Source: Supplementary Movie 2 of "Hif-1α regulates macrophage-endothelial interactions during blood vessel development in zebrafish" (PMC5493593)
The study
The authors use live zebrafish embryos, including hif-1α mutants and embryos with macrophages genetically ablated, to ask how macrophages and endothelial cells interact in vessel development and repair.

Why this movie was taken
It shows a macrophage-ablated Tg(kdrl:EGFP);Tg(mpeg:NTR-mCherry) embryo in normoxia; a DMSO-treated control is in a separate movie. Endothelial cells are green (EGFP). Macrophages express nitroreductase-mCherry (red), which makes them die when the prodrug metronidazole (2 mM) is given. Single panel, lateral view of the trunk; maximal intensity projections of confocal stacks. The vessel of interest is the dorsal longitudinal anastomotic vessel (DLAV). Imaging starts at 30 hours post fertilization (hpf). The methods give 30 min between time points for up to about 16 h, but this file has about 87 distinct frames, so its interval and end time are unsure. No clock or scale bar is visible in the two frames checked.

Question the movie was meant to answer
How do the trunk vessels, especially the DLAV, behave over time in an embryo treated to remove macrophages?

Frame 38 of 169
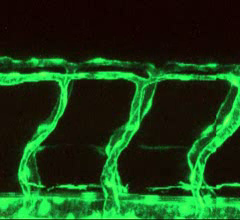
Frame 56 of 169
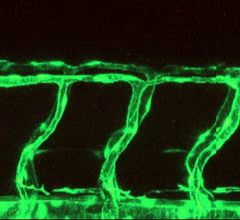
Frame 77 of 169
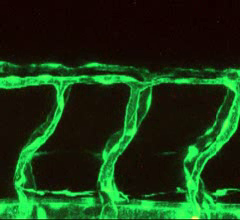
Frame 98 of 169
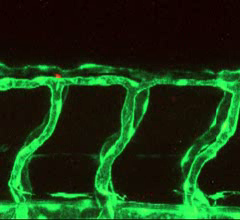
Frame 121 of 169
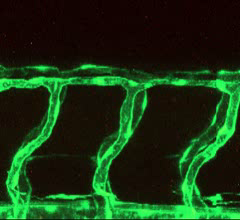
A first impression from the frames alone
A DLAV stretch loses its cross-link, thins to a V-shaped filament, then shows a gap. Seen: at 26-53 the partner is joined across this point and short links drop to the main strand. By about 77 the links are indistinct. At 106-121 the partner is a thin, sharply V-shaped filament dipping toward the old link site, and from about 140 two bright bodies face each other with little or no kdrl:EGFP between them. Inference: this ordered loss looks like local pruning or a slow disconnection of one DLAV strand, which the notes record only as patchiness. An mCherry-positive body sat here at 98-101, after the link had faded, so it did not start the loss. Dimming of the deeper strand is the main alternative.

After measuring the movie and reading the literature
Far-side vessel thins; a break is not shown
In one zebrafish embryo treated to remove macrophages, a stretch of the far-side vessel along the back fades until it looks broken, but faint vessel signal remains there in the projected image and other stretches of the same vessel fade just as much, so a real break is not shown.

What is missing comes first: no z-stack, junction label, blood-flow record or second ablated embryo was available, so neither a break nor a continuous tube can be proved. This is one site in one embryo.

The zebrafish dorsal longitudinal vessel is a pair of tubes, left and right, each fed by intersegmental vessels (ISVs). In this lateral view the bright lower tube is near the lens and the thin upper one is the far partner. The reader saw the far partner lose a link, thin to a V, and break.

Much of the appearance is there. The file holds about 29 real time points. After registration, two limbs join the strands early on, then merge and dim by about frame 77. A thin V follows, although a dip was there before. Between 126 and 138 its ridge is lost: peak signal falls from 78 at frame 120 to 43 at 138 and 30 at 166, while the right flank stays bright.

The pruning reading is not supported by three tests. First, the gap is not empty. Blur from the near strand into open tissue falls to 4 or less within 3-4 pixels, yet the gap site reads 32-44 above background 2-4 pixels out at all 5 time points from 138 to 160. Signal is weaker at 166, which goes against me. Second, the fading is not special to this site: 4 of 7 far-strand sections fall to 0.37-0.52 of their early signal. The other 3 keep theirs, so it is not simply depth or bleaching. The ridge test also fails along junction 2 and interval 3, where there is no such V. Third, the right limb continues the line of the far ISV, which would look like a cross-link where it joins its own DLAV. That ISV persists. The left limb lies over the near ISV, so a true bridge is not excluded.

I favour a wall that thins between cell bodies, perhaps as cells rearrange: the left cell body retreats slightly. That mechanism is untested. A true disconnection is about 12% likely.

The red cell arrives after the links faded and is at the site for one time point. None of 4 other movies shows such a gap, but strands overlap in both lateral ones.

The paper does not describe the event; Fig. 4c is cropped to other junctions. If real, it would resemble DLAV regression known from svep1 mutants under tricaine, with only the macrophage-depleted setting new.

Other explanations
1. True local disconnection or regression, about 12%. For: ridge lost in 1 of 1 site after thinning, weakest at the last frame, and such DLAV regression is known under anaesthesia. Against: residual EGFP, persistent far ISV, similar fading in 3 other sections.
2. General dimming of the deep strand or bleaching alone, about 4%. For: whole-image green falls from 88 to 50, partly because the aorta drifts out of view. Against: 3 of 7 far sections do not dim.
3. Rolling or drift alone hiding the links and wall, about 3%. For: drift of about 36 px. Against: near and far rows in the neighbouring interval stay near 44-48 and 33-36.
4. A macrophage cutting the link, about 1%. Against: the red cell comes after the links faded, for one time point, along the near strand.
Retreat of the left cell body (right edge from about column 46 to 40) is not a rival: it fits thinning by cell rearrangement and also early disconnection.

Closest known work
PMC8977097 (opened at passages) is nearest: in svep1 mutants imaged at 30-48 hpf, 74% of DLAV gaps came from regression of an existing connection between same-side ISVs, promoted by tricaine and reduced flow; WT siblings have few gaps (2.6%). Same: vessel, stage, anaesthesia, loss after connection. Differs: svep1 loss, no macrophage ablation, gaps scored directly.
PMC4401640 (opened at passages): regression as stenosis, junction remodelling and retraction, filmed in zebrafish ISVs. Same: order of thinning then separation. Differs: vessel and resolution.
PMC5493593 (source, opened): later WT DLAV regression with macrophage contact.
PMC4401649 and PMC3795766: titles and abstracts only.
Left as new if real: only the macrophage-depleted setting.

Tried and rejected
Uniform deep-strand dimming or bleaching, held in my first draft: rejected, 3 of 7 far sections keep their signal. Near-wall blur as source of the residual signal: tested and rejected for 138-160; at 166 the margin is smaller but remains. Gap detector as proof of a break: rejected, it also fires in 44-88% of columns at junction 2 and 31-90% in interval 3 from frame 60 on, and already 21-28% there at frames 11-24. Rolling alone: rejected, steady spacing in the neighbouring interval. Macrophage trigger: rejected on timing. Control comparison: not possible, strands overlap.

